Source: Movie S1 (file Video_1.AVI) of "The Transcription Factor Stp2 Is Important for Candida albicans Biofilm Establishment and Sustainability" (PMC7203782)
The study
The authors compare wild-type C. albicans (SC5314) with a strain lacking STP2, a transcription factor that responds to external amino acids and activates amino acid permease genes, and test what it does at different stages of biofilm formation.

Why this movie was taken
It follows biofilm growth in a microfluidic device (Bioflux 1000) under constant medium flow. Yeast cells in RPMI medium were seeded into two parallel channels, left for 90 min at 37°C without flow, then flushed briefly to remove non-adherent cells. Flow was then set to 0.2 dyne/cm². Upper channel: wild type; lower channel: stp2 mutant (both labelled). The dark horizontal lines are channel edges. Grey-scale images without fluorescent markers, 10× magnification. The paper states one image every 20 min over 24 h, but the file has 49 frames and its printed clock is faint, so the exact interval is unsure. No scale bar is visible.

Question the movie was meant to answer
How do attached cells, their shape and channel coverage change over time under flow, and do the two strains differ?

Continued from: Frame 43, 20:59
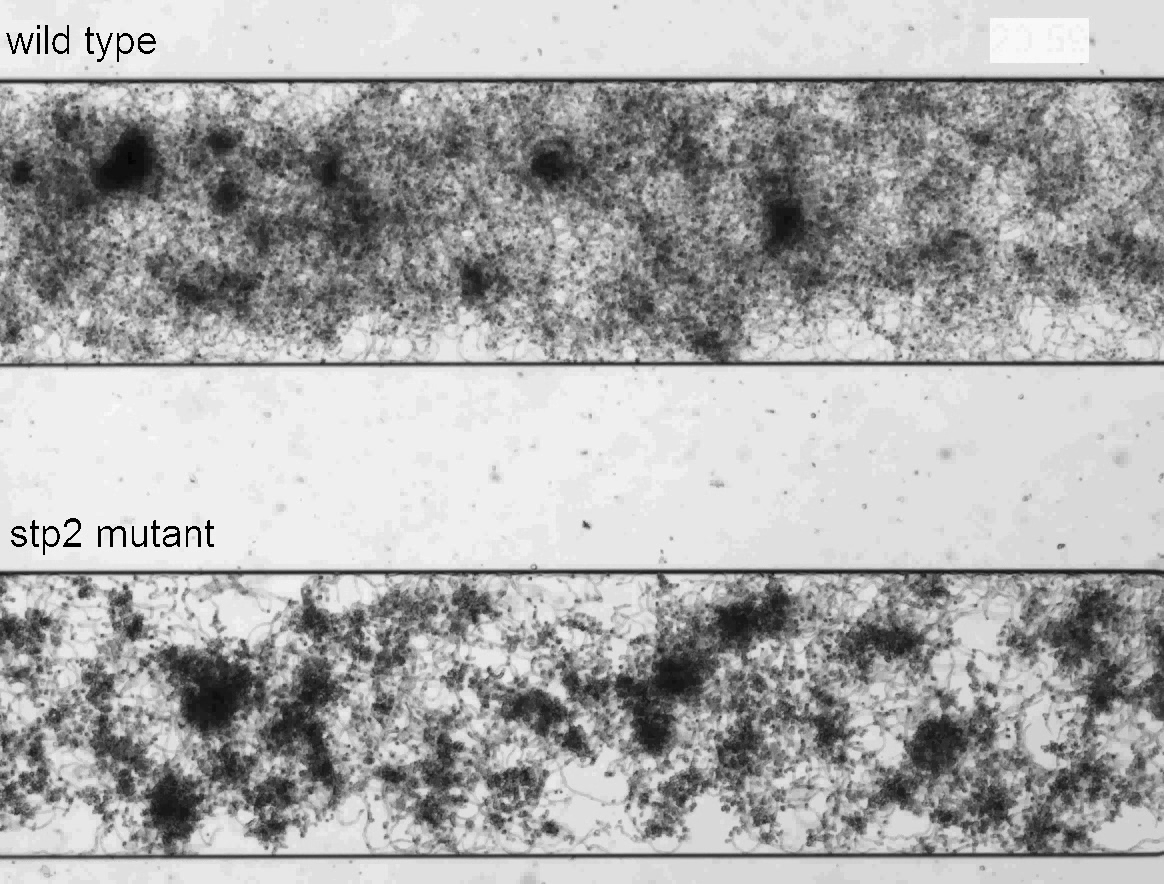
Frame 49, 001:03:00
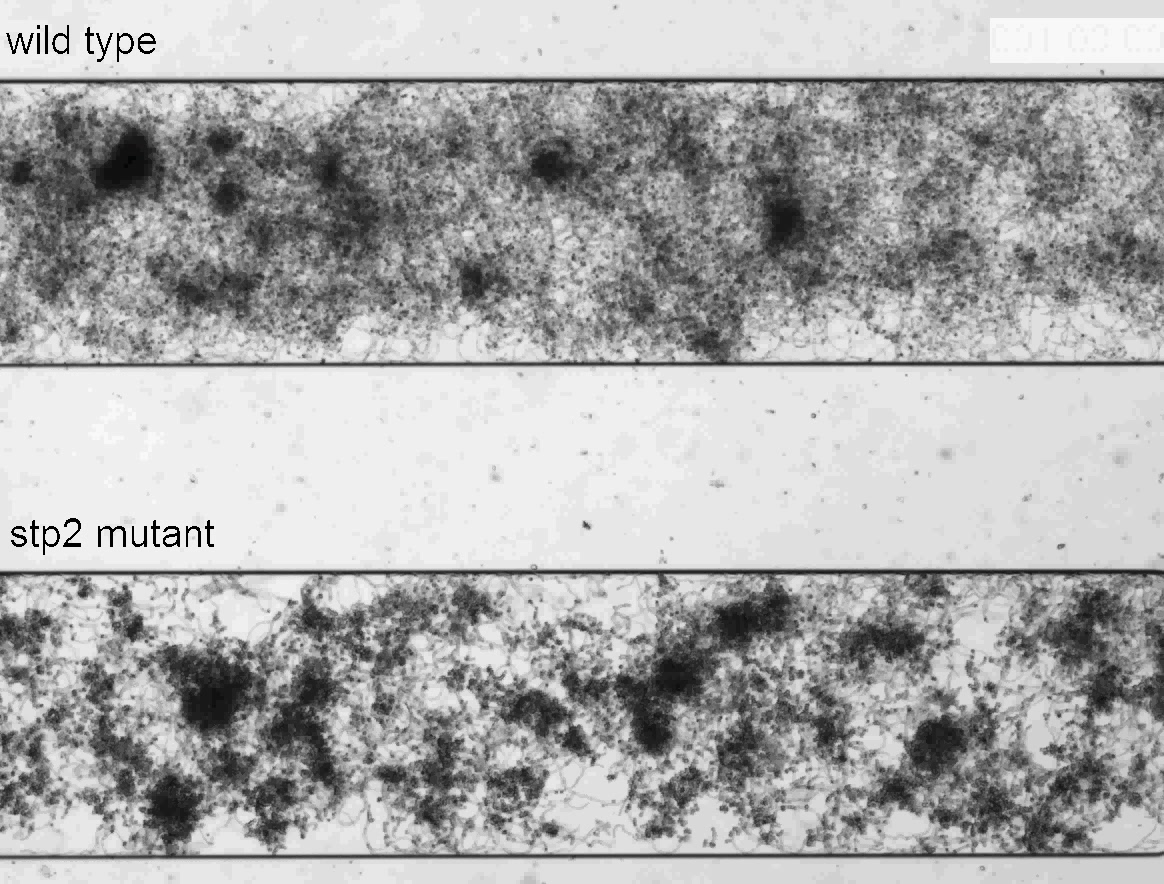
Neither biofilm expands measurably at the end of the day (about 24 h, reading the faint clock's leading 1 as a day). The wild-type mat instead lightens by about 5% along the whole field, most in its denser parts, while the mutant still darkens slightly. Cells may be leaving the mat or lysing; in other work, mature wild-type biofilms held more damaged or lysed cells than stp2 mutant ones (PMC9556537). A small focus change in the thick mat could also contribute. Mutant clusters keep almost the same rounded cells and outlines; only loose hyphae bordering bare areas bend or shift, probably pushed by flow.

Overall, *stp2* cells adhere, germinate late, form hyphae and hold their biomass under shear, but build a patchy network that leaves nearly a fifth of the floor bare. Half as many founders and a half-hour delay could explain much of this, because proportional growth was similar once hyphae formed. Deficient uptake of several amino acids is known in this mutant (PMC9556537), but uptake is not measured here. Equal founding density, an *STP2*-restored strain and replicate channels would be needed to separate growth from early adhesion.

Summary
*C. albicans* founds a biofilm from attached yeast, which send out hyphae that overlap into a mat. In other work, adhesins hold this mat together, and external amino acids activate Stp2, which switches on permease genes. At 00:00 both strains are scattered yeast and small clumps; the wild type has about twice as many and more short projections. The mutant germinates about half an hour later, then extends at a similar pace. By 03:00 wild-type hyphae form a loose mesh, whereas mutant hyphae are mostly in separate tufts. From 3 to 6 h both strains gain light-blocking biomass about 2.7-fold. Wild-type growth becomes infilling and stops abruptly at about 10 h. The mutant keeps adding hyphae and rounded bodies, probably lateral yeast buds, until a similar stop at about 13.5-15 h. Each stop travels along the channel, so exhausted medium is a likely cause. Both architectures then largely hold to the end (about 24 h; the clock is faint), although the wild-type mat lightens slightly after about 21 h.

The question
Partly answered. Cells of both strains change from yeast to hyphae, stay attached under flow and build biomass around their founders, as 00:00, 06:00 and 11:59 show. The strains differ clearly in coverage: about 72 against 39% of the floor at 6 h, 92 against 70% at 12 h and 94 against 82% at the end, when the wild type is a continuous mat and the mutant a patchy, connected network. Fewer founders and late germination could account for much of this, since proportional growth is similar in the first hours. Few founders are lost after the first image, so the density gap arose during seeding, attachment or the flush. Which of these caused it stays open: only one field per strain is shown, thickness cannot be read from above, and overlap in the wild-type mat could hide a modest growth difference.

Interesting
1. Growth stops abruptly in both strains, and the stop travels along the channel: across about 40 min near 10 h in the wild type, and about 1.5 h before 15 h in the mutant. Spent medium, oxygen or waste from cells upstream could explain it, as could falling flow. Arrest and sequence: fairly sure; cause: unsure. Faster flow, marked flow direction and sampling of the outflow would test it.

2. Mutant hyphae carry grape-like clusters of rounded bodies, and at equal biomass the mutant covers less floor than the wild type. Losing Stp2 may favour lateral budding over extension, or sparse founders may simply build separate heaps. Clustering: fairly sure; budding: moderately; a strain-specific shift: unsure, since the wild-type mat could hide similar clusters. Higher magnification with a cell-wall stain, at matched density and with an *STP2*-restored strain, would test it.

3. Wild-type hyphae leave a sparse, looped strip along one wall from 06:00 onward, which closes only in part; the mutant is also thinnest beside the walls. Few founders settled there, or the wall may alter attachment or bend hyphae. Persistence: sure; cause: unsure. Replicate channels with even seeding and reversed flow would test it.

